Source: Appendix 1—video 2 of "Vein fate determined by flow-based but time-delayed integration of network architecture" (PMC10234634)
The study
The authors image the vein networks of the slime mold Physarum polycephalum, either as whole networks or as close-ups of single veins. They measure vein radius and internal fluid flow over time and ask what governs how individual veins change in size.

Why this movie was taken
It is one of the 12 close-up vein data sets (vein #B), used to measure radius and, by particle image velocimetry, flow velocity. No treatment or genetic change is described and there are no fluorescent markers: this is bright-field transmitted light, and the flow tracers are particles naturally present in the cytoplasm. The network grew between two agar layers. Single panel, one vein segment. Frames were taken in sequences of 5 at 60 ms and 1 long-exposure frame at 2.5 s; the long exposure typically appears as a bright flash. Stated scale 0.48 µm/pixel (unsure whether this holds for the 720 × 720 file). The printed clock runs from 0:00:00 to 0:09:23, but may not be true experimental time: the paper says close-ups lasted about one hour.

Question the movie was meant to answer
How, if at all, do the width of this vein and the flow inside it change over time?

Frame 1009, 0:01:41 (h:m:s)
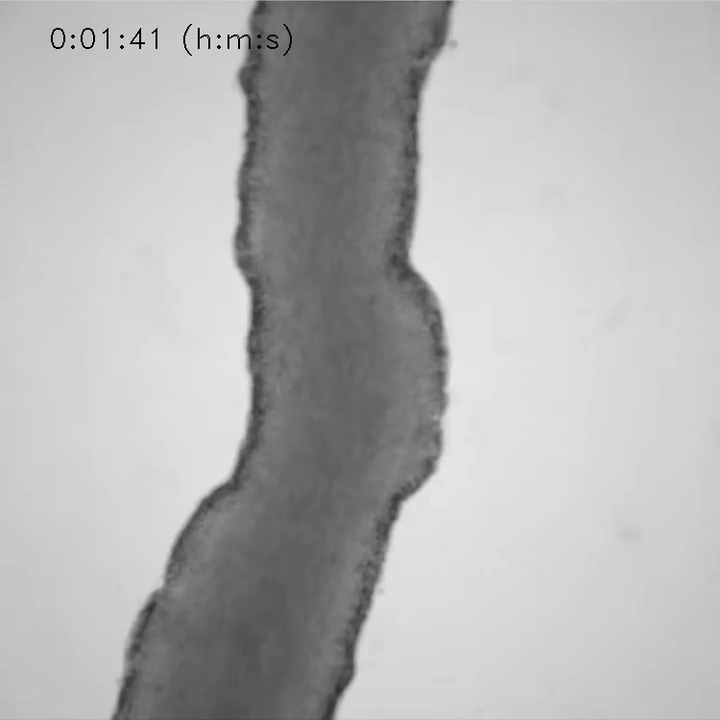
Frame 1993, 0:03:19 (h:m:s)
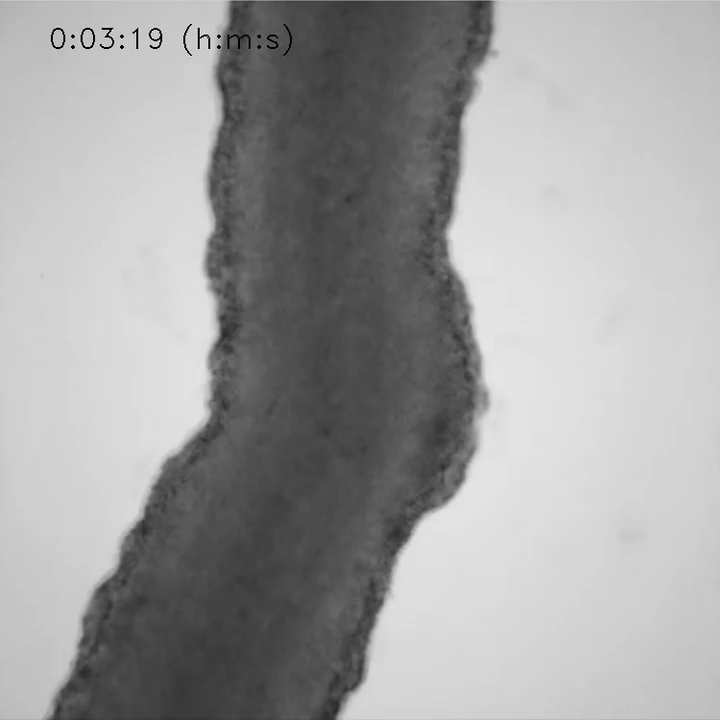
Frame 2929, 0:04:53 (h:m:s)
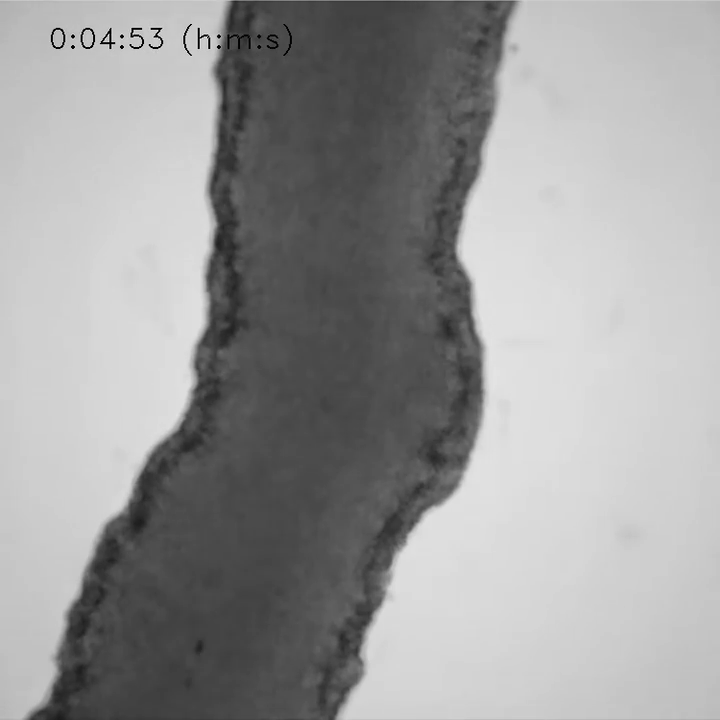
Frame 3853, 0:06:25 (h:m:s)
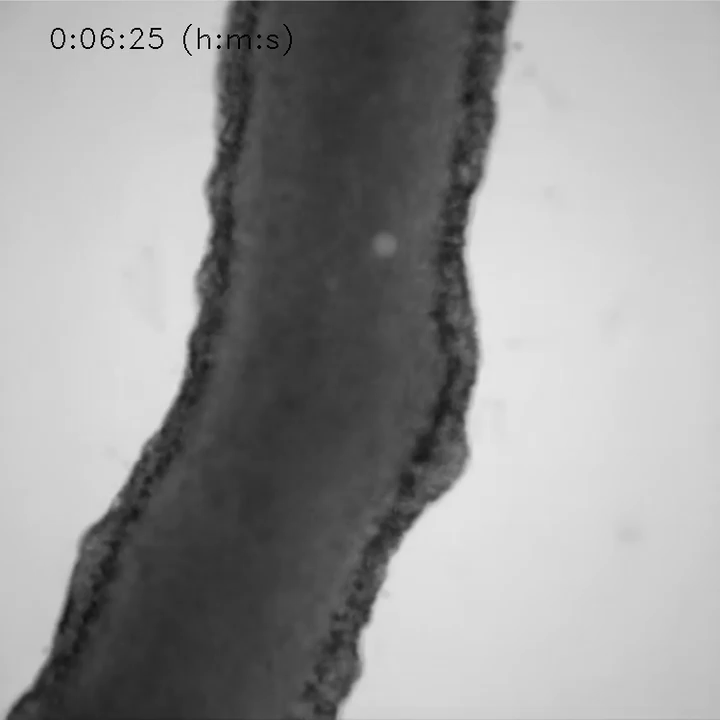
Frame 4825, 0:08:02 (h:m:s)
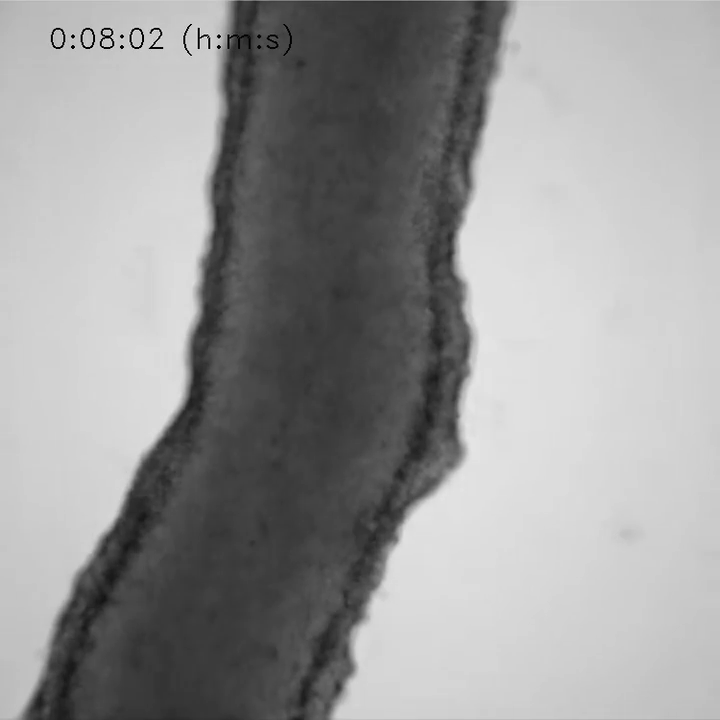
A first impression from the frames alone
Width pulses drop out while the lumen opacity rhythm continues, and the two rhythms change phase. Seen: a width pulse is weak or missing near frames 1620, 2380-2480 and 3750-3850; the kymograph shows blunt domes in place of separate peaks. As recorded in the notes, the lumen keeps paling and darkening on a beat of about 100 frames. Around frames 2300 and 3650 it is darkest near maximum width; after the two later slips its palest moment falls much nearer maximum width. Inference: two oscillators may act here, a local wall contraction and a network-driven change in depth, granule load or flow, and the local one can slip by roughly half a cycle. A vein moving between active pumping and passive filling would look like this.

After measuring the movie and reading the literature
Slime-mould vein walls fall out of step
In one slime-mould vein the width pulse nearly vanished three times while the darkness of the fluid kept its beat, and in two of those three the side walls had not stopped but moved in opposite phase, so the vein swayed instead of widening; no other vein examined showed that wall behaviour for long.

Flow in vein #B could not be measured from every tenth frame, and its neighbours are out of view, so which rhythm is active and which is passive remains untested.

A Physarum vein pumps by rhythmic contraction of its cortex. The reader saw width pulses drop out while the lumen kept paling and darkening. That is real. I traced both outer edges and the central absorbance. Exposure classes add a false 30-frame ripple, but the opacity rhythm survives in each class alone, at 97-99 frames like width, and image contrast elsewhere does not follow it. By the paper's roughly 65 min record one beat is about 70 s, an inferred conversion.

Width collapses near frames 1640, 2440 and 3800. Across these three, opacity keeps its beat within 10 degrees while width jumps by 118-170 degrees, so maximum width moves from the darkest moment towards the palest. At a fourth slip, 4480, opacity jumps too, by 160 degrees, and the phase drifts slowly elsewhere. Neither rhythm is a fixed clock.

At 2 of the 3 drop-outs the cause is not a stopped wall. At 2440 and 3800 each wall still moves 7-9 px, but in opposite phase, so width changes by only 2-5 px and the vein sways, in all row bands together. At 1640 both walls are truly weak. Stage movement is very unlikely: most agar specks moved far less than the vein. Those specks did not, however, independently record the left wall's slip.

The best account, inferred at about even odds, is superposition of a symmetric widening with another mode seen in opacity and sway, whose amplitudes vary together (r = 0.65). Against it, their relative phase wanders, width plus sway explain only 28% of opacity, and vein A shows almost no such amplitude link (0.11).

Elsewhere, loose width-opacity phase appeared in 5 of 6 veins (3 of 4 movies), by a cut-off chosen afterwards; three of those veins share a movie with few cycles. Vein C is mostly locked. Sustained wall slipping appeared in 0 of 6: wall phase exceeds 90 degrees for 11% of the time in B and at most 2.4% elsewhere. The wall slip is therefore a single-vein finding of two events.

The passages and #B figures opened in the source paper average contractions out, and its method uses intensity as a radius measure. The nearest work read shows contraction modes of changing relative phase from intensity alone. What is left as new is the comparison of opacity with width, and of wall with wall, in one vein; older strand literature was not reachable.

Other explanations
1. Exposure or contrast artefact (under 3%): opacity persists in each exposure class; vignette contrast does not follow it.
2. Stage or camera shift seen as sway (about 4%): it cannot change a width difference. An 8 px shift should move every agar speck by 8 px; 4 of 5 specks moved 1.0-2.9 px at 2440 and 2.5-3.7 px at 3800, with a tracker that recovered imposed 2 and 4 px shifts. Against: the speck nearest the right wall moved 5.1 and 7.6 px (it follows that wall, r = 0.76), and the stationary dust spot may lie in the optics, so it proves nothing about the stage.
3. One local oscillator slipping against a continuing network drive, the reader's version (25%): fits opacity keeping phase in 3 of 4 slips and the weak pulse at 1640; but at 2440 and 3800 both walls keep moving.
4. Two independently timed walls (15%): fits the cycle counts; not separable from common-plus-sway modes with these data.
5. Opacity as depth of a round tube only (5%): does not fit its larger relative amplitude and changing phase. Vertical bulging between the agar sheets or changing granule density remains open.

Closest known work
PMC8782570 (passages read) is nearest: contractions measured as tube intensity are a superposition of many modes whose amplitude, frequency and relative phase vary, also in a single tube. Same: irregular states and changing relative phase. Differs: one intensity value per position; opacity is not compared with width, nor left wall with right. What is left as new: that comparison, in one vein.
PMC10234634 (passages read): uses intensity as a radius measure; no phase comparison found.
PMC13635908 (passages read): circumferential actin in tubes contracts and relaxes; no left-right asymmetry in the passages read.
PMC11528663 (passages read): vein diameter and contraction image analysis; no wall antiphase in the passages read.
PMC4057197 (abstract opening only): contraction patterns in droplets, not tube cross-sections.
Older work on radial and longitudinal strand rhythms is a lead from memory; the search did not reach it.

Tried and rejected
Background phase correlation as drift control failed its positive control and is not used. Flow phase: not testable. First segmentation of C, E, F, G failed because about 20% of kept frames were white long exposures; redone without them. Opacity as a fixed linear mix of width and sway: R2 0.28 in B, 0.37 in A. Constant sway-opacity phase: not found. Agar specks as an independent record of the wall slip: did not confirm it. Left specks stayed nearer the right wall's phase, and the left-right speck phase was 103 deg at 2440 but 16 deg at 3800, where antiphase walls would predict about 180; specks follow the walls only weakly (R2 0.07-0.24, except 0.65 for the nearest). Neighbouring veins of #B: not in view.

